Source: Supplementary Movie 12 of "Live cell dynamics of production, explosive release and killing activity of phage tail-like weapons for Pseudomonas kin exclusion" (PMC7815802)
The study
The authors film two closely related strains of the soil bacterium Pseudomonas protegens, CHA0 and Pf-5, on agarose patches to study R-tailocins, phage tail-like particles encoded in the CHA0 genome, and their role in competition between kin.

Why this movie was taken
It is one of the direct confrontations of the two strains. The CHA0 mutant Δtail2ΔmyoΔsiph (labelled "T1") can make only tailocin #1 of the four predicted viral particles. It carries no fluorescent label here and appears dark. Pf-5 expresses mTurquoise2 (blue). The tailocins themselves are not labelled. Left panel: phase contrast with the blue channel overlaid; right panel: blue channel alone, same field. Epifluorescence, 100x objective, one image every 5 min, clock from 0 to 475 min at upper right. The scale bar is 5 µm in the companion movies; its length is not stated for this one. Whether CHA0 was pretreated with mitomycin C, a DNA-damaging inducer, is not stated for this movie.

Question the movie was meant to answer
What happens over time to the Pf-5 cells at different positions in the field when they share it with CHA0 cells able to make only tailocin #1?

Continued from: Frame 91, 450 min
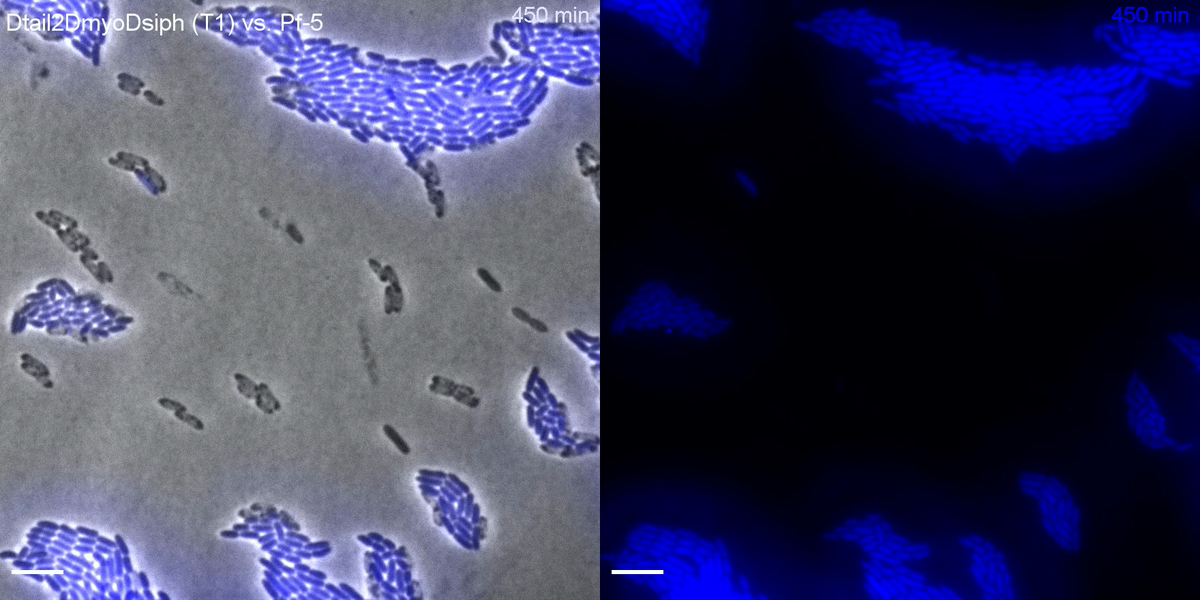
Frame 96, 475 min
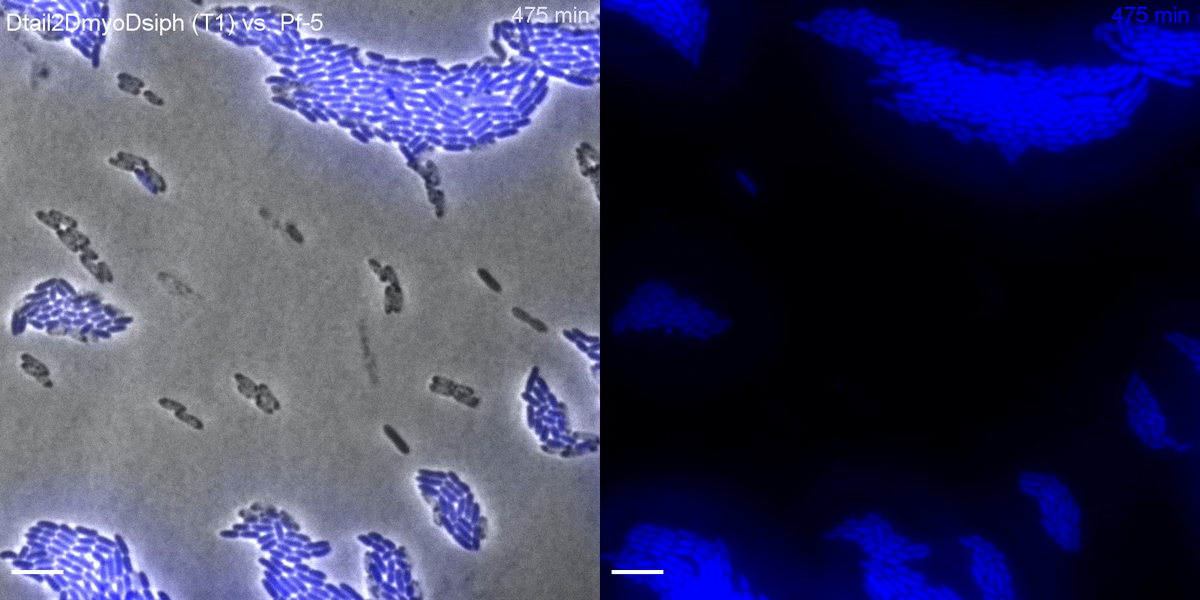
The system ends at rest: over these last 25 minutes no Pf-5 cell clearly empties, no CHA0 cell bursts, and now even the left colony keeps nearly the same outline and cell arrangement. The upper-left straggler still retains weak mTurquoise2, so its envelope holds what protein is left, though whether it could regrow is unknown.

The final pattern qualifies the simple link between nearness and death. Small central groups were wiped out, while the large upper and lower colonies survived with mostly marginal losses. Yet the left colony survived about as close to a burst CHA0 cell as the left-hand group that was emptied, and the upper-right colony survived although two long CHA0 cells burst against it. Survival therefore probably depended on chance hits and on how many cells were present to share the particles and keep dividing, as well as on distance.

The sequence of CHA0 lysis followed by Pf-5 death supports killing by tailocin #1. In companion movies with a CHA0 mutant lacking that particle, CHA0 cells still lyse yet Pf-5 keeps mTurquoise2 and multiplies, which makes other lysis products unlikely killers. Purified tailocin #1 also kills Pf-5, through its surface O-polysaccharides (PMC9213528). Regrowth on fresh medium would test whether the survivors are resistant or simply escaped.

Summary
CHA0 acts by self-sacrifice: some cells burst, probably releasing tailocin #1, which would spread, bind and puncture Pf-5 at a distance. Until about 100 min Pf-5 divided normally, even beside CHA0, so contact alone did not stop it. Between 95 and 120 min the CHA0 cells that had elongated burst into faint ghosts, while non-growing ones stayed intact. The first Pf-5 losses came at 105-115 min at the margins of the field, and from 125 min cells around the ghosts lost mTurquoise2 one by one, usually abruptly, sometimes in two steps. Nearly all remained rod-shaped, suggesting a breached envelope with the wall largely intact. Most small groups near the ghosts were emptied by about 280 min. Other colonies lost some cells, often at their edges, while survivors kept dividing. The last clear deaths came at about 300-335 min without a new CHA0 burst in view, probably from earlier hits. Growth slowed first in the large upper colony, by about 295-355 min, while the small left colony kept enlarging and dividing into shorter cells until about 450 min. This fits local nutrient or oxygen depletion. Little changed from then to 475 min.

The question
Pf-5 survival varied with position, but distance did not decide it alone. Small groups near the burst CHA0 cells were largely wiped out (175 and 295 min), whereas the upper colony and most lower groups, generally farther away, survived with partial losses (390 and 475 min). Two cases break the pattern: the left colony survived about as close to a burst cell as the emptied left-hand group, and the upper-right colony survived although two CHA0 cells burst against it. Early losses in the lower-left corner group, far from any visible burst, suggest sources outside the field. The movie answers what happens clearly, but why only partly, because tailocins are unlabelled and group size varies with distance. Companion movies with CHA0 lacking tailocin #1 supply the missing control: CHA0 still lyses, but Pf-5 keeps its marker and multiplies. With the known sensitivity of Pf-5 to purified tailocin #1 (PMC9213528), this makes it the likely killer here.

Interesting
1. CHA0 cells that visibly elongated burst, while others that began at a similar length neither grew nor lysed for 475 min. Active metabolism may be needed to complete the lysis program, or the non-growers may be dead. I am confident in the split, but not its cause. A tailocin-promoter reporter with a viability dye would test it.

2. Several Pf-5 cells stopped growing and held extra mTurquoise2 before emptying, some of them hours after the last seen burst. Tailocin hits may arrest cells before the envelope ruptures, with undiluted marker accumulating. One straggler lost about half its marker at 190-200 min and kept the rest to the end, so a breach may stall or reseal. I am moderately confident. A membrane-potential dye with purified tailocin #1 would test it.

3. Several larger colonies kept growing while losing mainly marginal cells. Outer cells and debris may absorb particles and shield the interior. I have low confidence, because these colonies also differ in distance and some survivors could be resistant. Dosing clusters of different sizes evenly with purified particles, then rechallenging regrown survivors, would separate these explanations.

